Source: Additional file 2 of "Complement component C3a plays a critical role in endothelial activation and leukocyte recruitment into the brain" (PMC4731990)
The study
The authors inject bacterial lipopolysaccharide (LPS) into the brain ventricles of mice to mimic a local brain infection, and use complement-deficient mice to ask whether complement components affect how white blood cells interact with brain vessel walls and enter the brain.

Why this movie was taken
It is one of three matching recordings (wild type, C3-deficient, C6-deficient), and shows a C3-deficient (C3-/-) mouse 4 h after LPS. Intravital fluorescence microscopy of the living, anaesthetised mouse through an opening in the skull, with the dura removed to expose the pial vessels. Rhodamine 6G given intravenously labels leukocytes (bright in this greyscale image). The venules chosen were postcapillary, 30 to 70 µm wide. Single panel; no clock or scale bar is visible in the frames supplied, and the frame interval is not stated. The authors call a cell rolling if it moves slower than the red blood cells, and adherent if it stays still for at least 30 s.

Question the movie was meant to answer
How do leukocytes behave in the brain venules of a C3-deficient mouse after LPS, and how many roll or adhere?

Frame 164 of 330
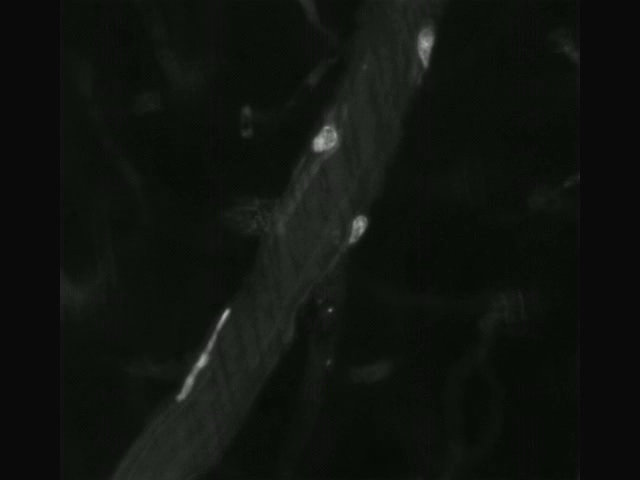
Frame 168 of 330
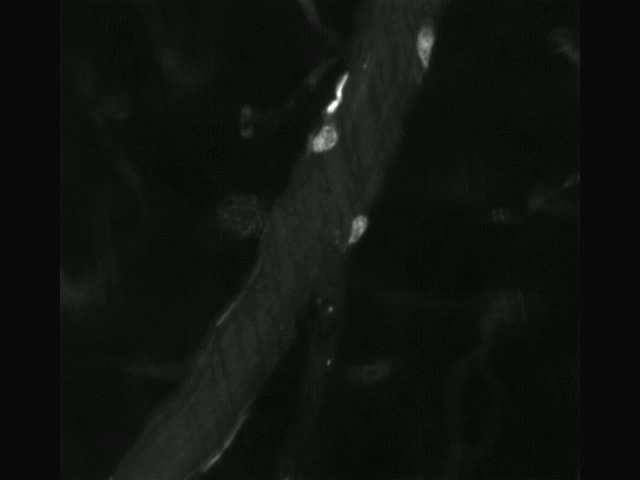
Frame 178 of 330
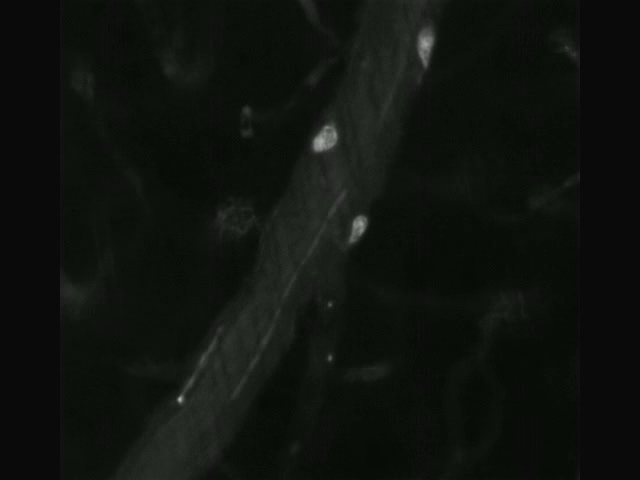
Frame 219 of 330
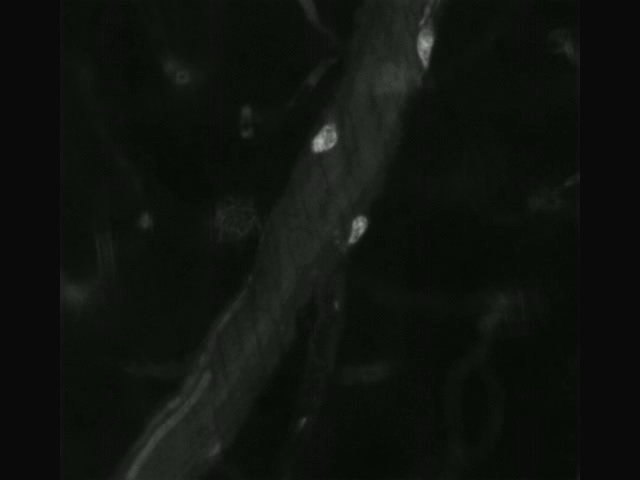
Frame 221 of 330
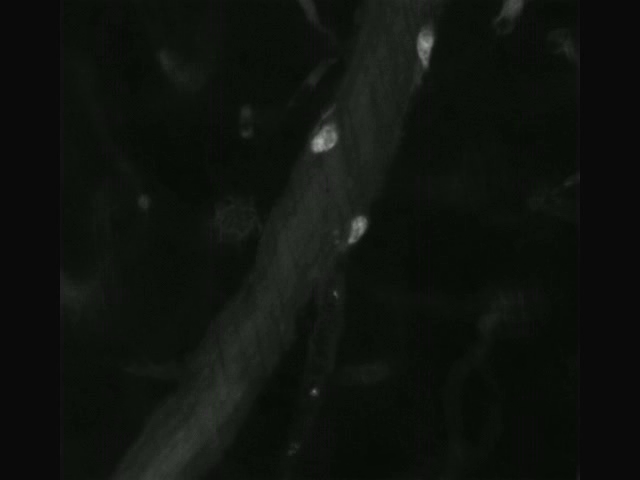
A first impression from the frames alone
Blood in the feeding branch halts, slips backward and surges while the venule keeps flowing. Across the exposures described in the notes, bodies far apart in the branch move, stall and reverse together while the attached leukocytes stay fixed. Shared motion implies movement of the blood column, not separate bonds. A near-balanced pressure between branch and venule, upstream arteriolar vasomotion, or intermittent plugging of a feeding capillary could each cause it. Such low-shear episodes could favour platelet contact.

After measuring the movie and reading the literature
Blood in one small feeder stops and reverses
In one small vein branch in the brain of one inflamed mouse, blood slowed, halted and slid backwards for short spells (three clear, one doubtful) before moving on, while cells still streaked through the larger vein it joins; the cause is unknown.

What cannot be tested comes first. The movie has no clock, no physiological record and no view of the vessel supplying the branch; the other two movies contain no branch with trackable bodies. The cause is therefore open, and everything below concerns one branch in one mouse.

Within those limits the observation holds. Among 100 distinct exposures, bright bodies in the branch show three clear backward spells and one doubtful one. In frames 137-147 and 267-273 every one of three tracked bodies ends further from the venule (+5 to +23 px, and +4 to +7 px). In 237-250 the motion is to-and-fro with a net slip of only 2-6 px. Over these spells 25 of 34 body-steps are backward, 6 are near zero and 3 forward. Between the first two, all 15 linked steps in frames 157-177 are within 2 px, a true halt, and before it all three bodies surged 13 px together.

The bodies move as a column. In the 22 of 59 exposure pairs where near and far halves could both be matched, they agree (r=0.93) and never oppose. The remaining 37 pairs are untested, some poor matches disagree, and unequal steps show the column is not rigid. Two of three attached leukocytes and a static structure move less than 0.7 px at these times; the third gave one 3.6 px reading.

The venule is not halted at the first spell. For 237-250 the evidence is divided: a lenient filter finds streaks in all five exposures, a strict one in none. A cell in another capillary slowed then, though it did not reverse. A shared slow change is thus a serious rival.

The simplest account is near-equal pressure in branch and venule. Loss of upstream supply is one possible reason. Long streaks occur only in early exposures (4 of 30 against 0 of 70), but median streak length did not change, and the rise in visible bodies may only reflect slower flow. The bodies may be platelets by size; no label tests this. A dot string forms in this venule and, by eye, in C6-/-; an unbiased count does not show a general build-up (40 gained and 21 lost here, 4 and 7 in WT, 10 and 11 in C6-/-), so I no longer offer light injury as a common cause.

The source paper reports rolling and adhesion, not flow, in any figure opened (1-6). The nearest paper opened, PMC6750893, describes fluctuating capillary flow. This is one further case of unsteady microvessel flow.

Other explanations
1. Upstream vasomotion or a slow network-wide change: about 0.25. For: the left capillary slowed from about 16 to 7 px per exposure at f240-250, and strict venule streaks vanish there. Against: no capillary-branch correlation (r=0.05, n=13), no reversal of that capillary.
2. Breathing, heartbeat or venous back-pressure sampled too slowly: about 0.2. Against: irregular spacing and a halt of six steps within 2 px; but no clock exists, so it stays open.
3. Local obstruction at the branch mouth: about 0.1. The leukocyte beside it is stationary throughout; nothing else is seen.
4. Light or dye injury driving clumps: a possible origin of the leading cause, untested. A dot string also appears by eye in C6-/- (box count 0.0 to about 1 per exposure), but the unbiased count of new versus lost static dots does not support a general build-up: C3-/- 40/21, WT 4/7, C6-/- 10/11.
5. Stage or tissue motion: <0.02. 6. Separate bodies rolling or detaching: about 0.03; unequal steps (+12,+6,+5) show the column is not rigid, yet signs agree.

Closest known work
Nearest opened: PMC6750893 (passages), brain capillary simulations and in vivo data; says velocities at bifurcations fluctuate in time. Same: unsteady flow in small brain vessels. Differs: capillaries, time-averaged analysis, no reversal in a venule tributary in the passages read.
PMC1550823 (passages): septic rat liver, rhodamine 6G, platelet adhesion and reduced microperfusion; no reversal in the passages read.
PMC4256476 (passages): leukocyte arrest restricts venous flow in cerebral malaria; no reversal in the passages read.
PMC11014502: occluded spinal venule; no reversal data read. PMC6823551: LPS and cerebral venules; none read.
A remembered study of reversals upstream of blocked ascending venules was not found, so it is only a lead. Left as new: one recorded instance of to-and-fro flow in a pial tributary after LPS in a C3-/- mouse.

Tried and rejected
Drift, focus and repeated frames as causes. Independent rolling. Claim that tissue and all leukocytes move by a fraction of a pixel: withdrawn for leukocyte A. Claim of -35 px steps before f133: withdrawn, identities ambiguous. Claim of four reversals: narrowed to three clear. Claim that the dot string is general: withdrawn after a check. At f240-243 far bodies could be read as -22 px while near ones move -7; the linker instead gives +5 for one, so that step is unresolved. Right-hand vessel stall at f137-143: too faint. Ten searches found no matching report.

